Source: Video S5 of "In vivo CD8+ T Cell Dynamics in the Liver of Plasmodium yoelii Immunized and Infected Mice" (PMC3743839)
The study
The authors use intravital confocal microscopy of the exposed liver of anaesthetised mice to follow CD8+ T cells in naive, immunized and malaria-infected animals, and ask how these cells act against liver-stage parasites.

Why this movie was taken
It belongs to the adoptive transfer experiments. A BALB/c mouse was infected with P. yoelii sporozoites expressing GFP. About 18 h later it received one million CD8+ T cells from the spleens of donor mice immunized with radiation-attenuated sporozoites (Py-RAS), and imaging began immediately. Bright green is the GFP parasite (liver stage), red is a transferred CD8+ T cell loaded with a Calcein Red-Orange dye, blue is Hoechst-stained nuclei, and dim green is tissue autofluorescence. Single panel; Z-stacks recorded over time. The printed clock runs from 0 to about 9 min over 11 frames, so roughly 55 s apart. Scale bar 20 µm.

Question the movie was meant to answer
How does a transferred CD8+ T cell behave over time, in position and shape, in a liver containing an early liver-stage parasite?

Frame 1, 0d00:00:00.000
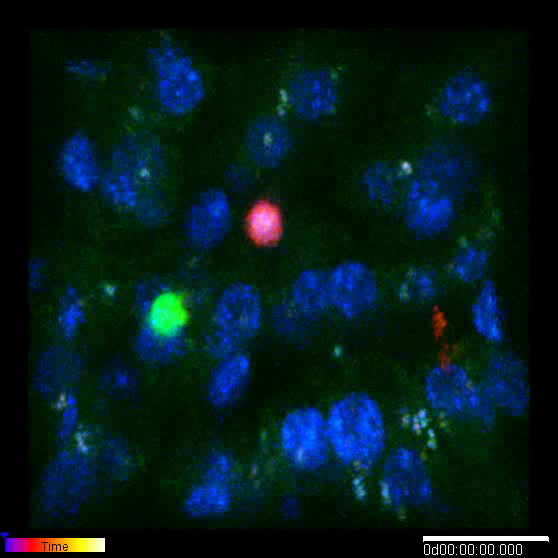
This is living liver tissue, in which plates of hepatocytes line sinusoids, the leaky capillaries that carry blood and lymphocytes past them. Large round Hoechst-stained nuclei, some in pairs, mark hepatocytes, which are often binucleate; the smaller, elongated nuclei probably belong to sinusoidal lining cells. The dark lanes between them are probably sinusoids.

One hepatocyte appears to house the GFP parasite, a compact body about 6 by 8 µm, pressed against what is probably its host's nucleus. At about 18 h it is still a small early liver stage, known to grow inside a parasitophorous vacuole before producing thousands of merozoites. Infected hepatocytes can display parasite peptides on MHC class I, which primed CD8+ T cells can recognise.

The experiment asks whether a transferred T cell from an immunized donor patrols, stops or approaches this target. The cell is intact enough to retain Calcein, and its nucleus nearly fills its 6 by 7 µm body, as expected of a lymphocyte. It is rounded, with no obvious leading edge or tail, and lies about 21 µm from the parasite, centre to centre, so the two are not in contact. This could be a pause or recent arrival; one frame cannot distinguish them. The ragged Calcein-channel fragments in a dark lane may be cell debris or a cell swept past during scanning.

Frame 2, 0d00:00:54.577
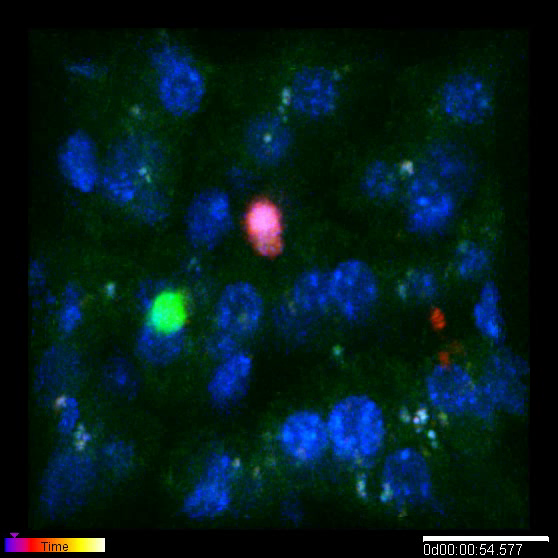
The T cell changes shape but has not yet travelled. In about 55 s it stretches from roughly 7.5 to nearly 10 µm long while its width barely changes. Neighbouring hepatocyte nuclei hardly shift and the parasite keeps its outline, so the field as a whole has not moved enough to explain this. The new length is a dimmer lobe at one end. It could be an actin-driven protrusion, but the lobe carries clear Hoechst as well as Calcein, so it is not plain cytoplasm: either part of the nucleus has followed into it, or the cell slipped by about 2 µm while the Z-slices were being taken and was recorded twice. The cell's total Hoechst signal also rises by about half while other nuclei stay constant, which points to a change in how its depth is sampled. Only later movement can tell whether the lobe belongs to a crawling front or tail.

It does not point straight at the parasite, and the gap remains about 21 µm, so there is no evidence of targeting. The parasite itself is unchanged.

The Calcein-positive fragments are still in place, which argues against a passing cell; they are more likely adherent debris or dye taken up by a sinusoidal cell.

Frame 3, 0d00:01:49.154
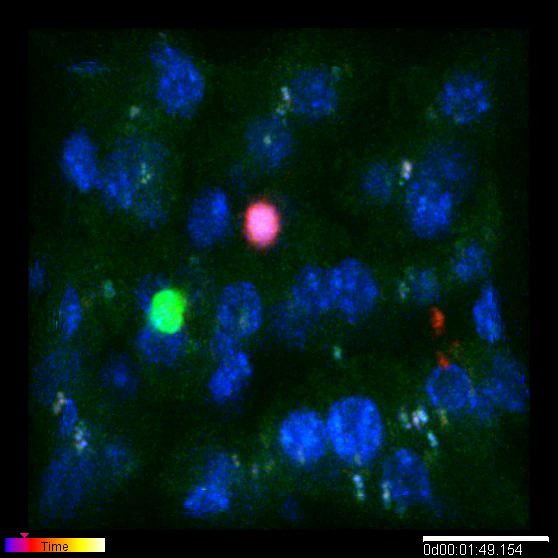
The T cell has lost its dim lobe and rounded up again, so the elongated shape lasted no more than about two minutes and did not lead to crawling. The cell is back to about 8 µm long, with Calcein and Hoechst signal filling nearly all of it. The nucleus-filled body does not follow the lobe: it moves only about 0.4 µm, mostly sideways toward the neighbouring hepatocyte nucleus. Withdrawal of a protrusion by actomyosin contraction would fit, as would a cell that had slipped briefly during the previous scan. A short-lived change without travel fits a T cell held in place, probably in a sinusoid, but neither an attachment nor the vessel wall is visible.

The T cell still shows no approach to the parasite: the roughly 21 µm in earlier notes is centre to centre, leaving about 13 µm between their edges. The parasite keeps its size and bright GFP, with no sign of damage. The Calcein-positive fragments stay put, further supporting stationary material.

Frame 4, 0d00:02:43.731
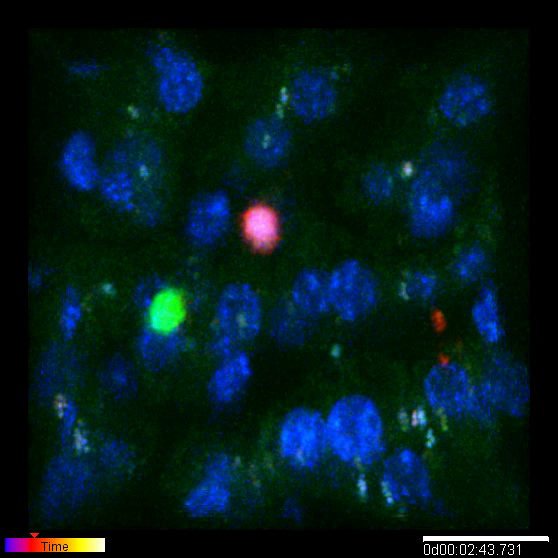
The T cell stays in place and remodels its edge only slightly, so its pause has now lasted almost three minutes. The cell is about 8 µm long, up perhaps half a micrometre, and a little broader. A dim cap of weaker Calcein and Hoechst signal has appeared at one end, and a thin Calcein-rich crescent with little Hoechst lies on the flank facing the nearest hepatocyte nucleus. Both are probably cytoplasm outside the nucleus, perhaps small actin-driven bulges, but changes this small could also come from the cell tilting or from where the Z-slices cut it. The cell shows no stable front and tail, the polarity known from crawling T cells.

The dim cap points well off the line to the parasite, and the centre-to-centre gap is still about 20 µm, so there is no sign of targeting. The parasite's GFP remains bright and compact; its slightly smoother outline is too small a change to read as growth or damage.

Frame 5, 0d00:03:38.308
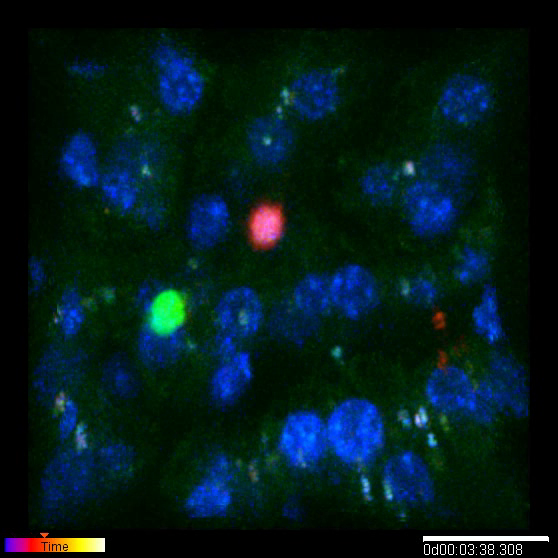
The T cell shifts by a little under 1 µm in 55 s, away from the neighbouring hepatocyte and the parasite. Nearby nuclei move only a few tenths of a micrometre, so the cell has probably changed position relative to the tissue. The move largely undoes a slower sideways drift of about half a micrometre over the preceding two intervals, so it looks like rocking about one spot rather than departure. Liver CD8+ T cells searching freely average about 2.5 µm per minute (PMC9580869); settling or a nudge from blood flow would explain this shift as easily as motility.

The cell keeps its rounded-oblong outline, and the Calcein-rich crescent on its hepatocyte-facing flank has gone, so that bulge, if real, was short-lived. Hoechst signal within the cell falls by about a third and looks patchier, and total Calcein dips by about a tenth, although neighbouring nuclei stay bright. That rules out general bleaching of Hoechst; probably the cell or its nucleus has tilted or moved in depth, so the slices catch less of it. Strong, retained Calcein argues against a ruptured membrane.

The centre-to-centre gap is about 21 µm, as at the start, and the parasite's GFP body is unchanged, so targeting remains unsupported.

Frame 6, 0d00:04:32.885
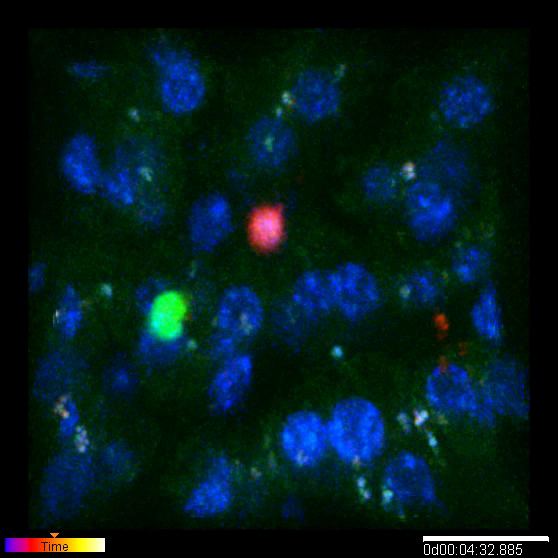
The T cell is stationary again while its edge keeps remodelling. It shifts by about 0.3 µm, and the parasite and nearby nuclei shift by as much or more, so the liver has moved slightly and carried the cell along. The centre-to-centre gap stays near 21 µm: the previous small displacement has neither reversed nor grown into a crawl.

A small Calcein-positive point, under 1 µm long, now projects from one shoulder of the cell, facing away from the parasite. It carries little Hoechst, so it is probably a cytoplasmic protrusion driven by actin, or a tether to the vessel wall; sampling in depth could also create it. Hoechst signal is concentrated toward the middle of the cell but does not regain its earlier brightness, consistent with a nucleus that has shifted or tilted in depth and stayed there.

The parasite stays bright but shows a shallow notch beside a faint Calcein-channel speck. With no T cell there, this may be a neighbouring granule or a different optical section; it is not evidence of attack.

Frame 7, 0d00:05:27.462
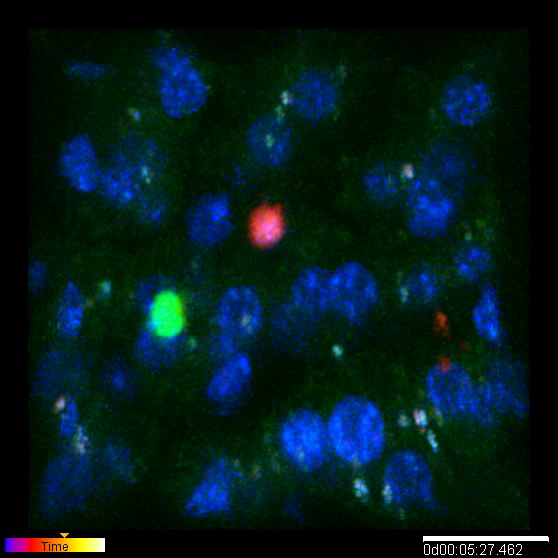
The T cell still holds its place after more than five minutes, but its outline and internal layout continue to change. Its body shortens from about 8 to 7.4 µm, mainly because the rim opposite the shoulder projection draws in. The projection persists but is broader and blends into the cell edge, making a fixed tether to the vessel wall less likely than a changing cytoplasmic bulge. Hoechst signal now sits toward the end opposite the bulge, leaving a Calcein-rich, Hoechst-poor zone around it. The nucleus has probably shifted or tilted within the cell, perhaps under actomyosin tension. Both dyes are slightly weaker again while neighbouring nuclei are not, so some of the apparent shrinkage may be the cell moving out of the sampled depth. This could be the start of front-rear polarity, but no crawling follows: the cell's drift of about 0.2 µm is matched by the nearest hepatocyte nucleus.

The parasite remains about 21 µm away, centre to centre, and bright with GFP. Its notch has largely disappeared, restoring a smooth oval, which supports the earlier reading of an overlying granule or a different optical section rather than damage.

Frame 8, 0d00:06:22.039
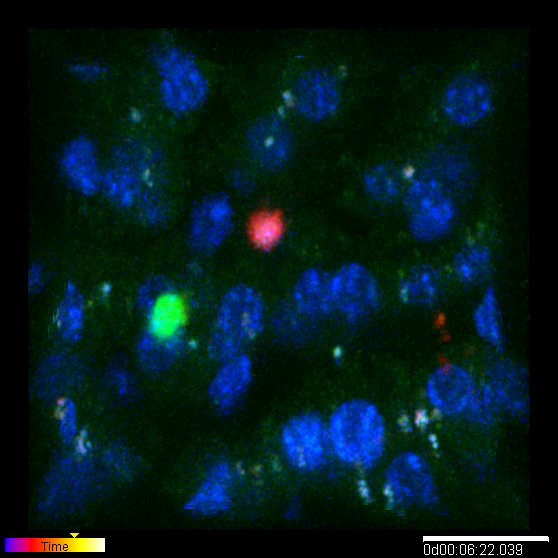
The T cell stays put past six minutes, but its asymmetry is lasting longer than its earlier shape changes. The shoulder bulge, now visible for a third frame, stands out again behind a shallow dip in the cell edge, while the opposite end narrows to a blunt tip. Hoechst signal remains concentrated toward that tip, so the nucleus probably still sits away from the bulge. An actomyosin cortex contracting unevenly could hold this shape, and weak front-rear polarity is possible. However, the cell's half-micrometre shift is largely matched by the nearest hepatocyte nucleus, so the shape is not driving a crawl.

The narrowed end points well off the line to the parasite, which remains about 21 µm away, centre to centre, and bright with GFP.

The Calcein-positive material stays in the same lane but has separated into smaller pieces; loose debris shifting or dye-filled granules within a sinusoidal cell could both explain that.

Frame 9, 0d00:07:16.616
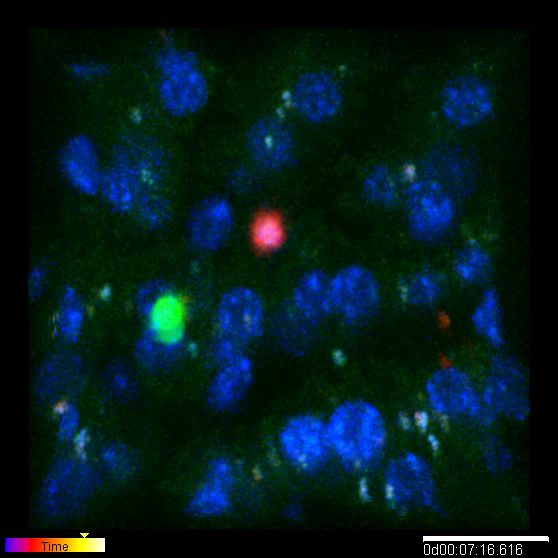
The T cell's asymmetry is less distinct, and it still has not crawled, which weakens the idea that it was polarising to move. The shoulder bulge, distinct for three frames, now blends into a flatter, broader edge, and the narrow tip opposite has filled out. Hoechst signal lies somewhat closer to the middle, with Calcein-rich, Hoechst-poor cytoplasm at both ends. The nucleus may have recentred partly as cortical actomyosin tension evened out, but a blurred image of an unchanged cell could look much the same. The cell shifts by half a micrometre while the nearest nucleus barely moves, yet this is about the size of tissue jitter seen earlier, and it remains about 21 µm from the parasite, centre to centre.

The parasite stays bright but now has a dimmer lobe at one end. Some hepatocyte nuclei have a similar dim skirt, so the liver probably moved between Z-slices, perhaps with breathing; the lobe is not evidence of growth, division or damage. The same motion could account for much of the T cell's change.

The Calcein-positive material persists in its lane, with the middle piece fading from view.

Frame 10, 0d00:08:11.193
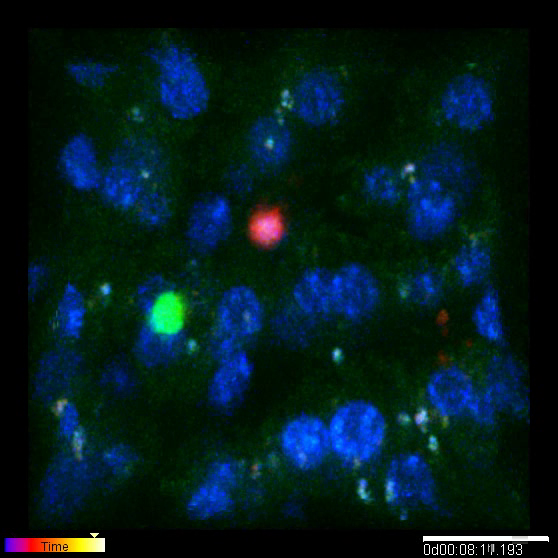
The T cell stays in place past eight minutes and rounds up further, shortening from about 7.4 to just under 7 µm. A small Calcein-rich, Hoechst-poor point now stands out on a shoulder facing away from the parasite, much like the earlier projection. The cell may be re-extending cytoplasm from a favoured patch of its actin cortex, or the bulge may have persisted and been blurred in the last frame by liver motion. Even so, no crawl follows: the cell shifts about 0.75 µm, of which the nearest hepatocyte nucleus accounts for roughly a quarter, but the shift mainly reverses that of the previous interval. The parasite's outline retracts the same way, by about 0.4 µm, so uneven liver motion during the scans could produce most of this back-and-forth.

The parasite has lost its dim lobe and is a smooth, bright oval again, which supports tissue motion rather than growth or damage. It remains about 21 µm from the T cell, centre to centre, so any effect would have to act without contact, and none is visible.

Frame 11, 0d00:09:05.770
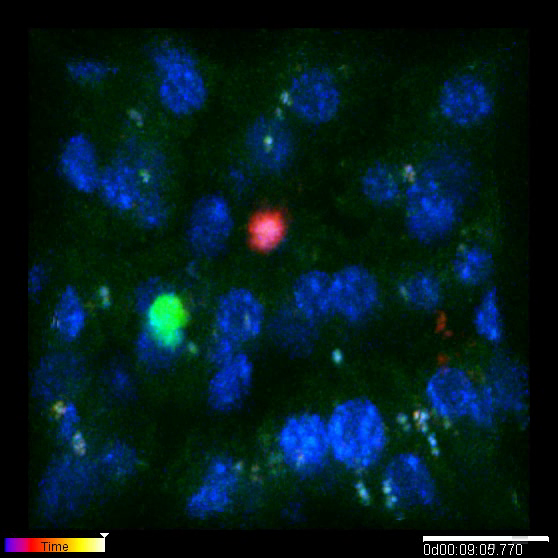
The T cell ends the movie where it has spent it, holding position with a changing outline and Calcein still retained. It lengthens to about 7.5 µm, the shoulder point blends into a broad Calcein-rich, Hoechst-poor edge, and the opposite end tapers. Uneven actomyosin tension could drive this, but the cell and the parasite shift together by about half a micrometre, so liver motion probably contributes. The taper leans somewhat toward the parasite's side, but the centre-to-centre gap stays near 21 µm, so this is not an approach.

The parasite again shows a dimmer lobe, at the end overlying its probable host nucleus. Its return suggests part of the parasite lies at another depth and is sampled only when the liver shifts; a lobe that comes and goes within a minute is unlikely to be growth or division.

Over nine minutes, this one T cell neither crawls nor contacts the parasite, whose GFP stays bright. Relative to the nearest hepatocyte nucleus it ends only about half a micrometre from where it began. In this transfer system, donor CD8+ T cells are reported to stay rounded and immobile in the liver's small vessels for at least three days, whether or not the recipient is infected (PMC4445044). The arrest seen here therefore need not mean that the cell recognised antigen.

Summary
In the liver, blood-borne T cells pass through sinusoids alongside hepatocytes. Primed CD8+ T cells can recognise infected hepatocytes through parasite peptides on MHC class I. Here a small GFP parasite, about 6 by 8 µm, lies against what is probably its host hepatocyte's nucleus, and one Calcein-loaded T cell sits 20–21 µm away, centre to centre, leaving about 13–14 µm between them.

The T cell holds this place for nine minutes while its outline changes. A dim lobe, containing Hoechst as well as Calcein, stretches it to nearly 10 µm at 0:55 and is gone by 1:49; it could be a protrusion or a brief slip during the scan. A shift of just under 1 µm at 3:38 largely undoes an earlier sideways drift and does not become a crawl. From 3:38 the cell's Hoechst signal is lower by a third, and later by half, while neighbouring nuclei stay bright; Calcein weakens less. Probably the cell or its nucleus tilts or moves in depth. A shoulder bulge appears at 4:33, blurs at 7:17, is distinct again at 8:11 and blends into a broad edge by 9:06. Uneven actomyosin tension could drive these changes, but nothing here reports it. The parasite stays bright; its intermittent lobe probably reflects liver motion between Z-slices.

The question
The T cell stays put and changes shape modestly and reversibly. Between 0:00 and 9:06 its net displacement is about 1.2 µm, falling to about 0.5 µm relative to the nearest hepatocyte nucleus. The 0:55 and 1:49 frames show the largest change of shape; 4:33 to 9:06 show smaller changes without travel. It never contacts the parasite, which shows no visible damage.

The movie answers the behavioural question clearly for this cell, but moves completed and reversed within 55 s would be missed. The study's other movies put it in context. In Video S7, also at 18 h, a transferred cell stays at one hepatocyte corner for 15 min with no parasite visible in the field, so a nearby parasite is not needed for arrest. In Video S6, at 42 h, one cell is displaced by about 12 µm between frames while others stay, so this kind of imaging can catch movement. Transferred cells are reported to stay immobile with or without infection (PMC4445044). Adhesion, lodging or altered state after transfer are therefore at least as likely here as antigen recognition.

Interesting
1. The T cell seems to separate shape change from locomotion: a Calcein-rich, Hoechst-poor bulge recurs on one shoulder, facing away from the parasite (4:33–6:22, 8:11). It could mark a weak rear pole or an adhesion site. Confidence is moderate for remodelling, low for polarity, because liver motion blurs edges and the cell's sampled depth appears to change. Faster imaging with F-actin and uropod reporters, a vessel label and LFA-1 blockade would test this.

2. The parasite keeps its place against a probable hepatocyte nucleus throughout. This could aid nutrient capture or simply reflect limited space. Confidence is fairly high for the overlap, low for true contact or function. Thin optical sections with vacuole and nuclear-envelope markers, across many infected cells, would test it.

3. Calcein-positive fragments persist in one dark lane, vary in number and lose more than half their signal over the movie. They could be a dead transferred cell held or engulfed by a Kupffer cell, with the fading due to dye loss, bleaching or movement in depth. Confidence is low; F4/80 labelling, a death dye and a control without transferred cells would help.

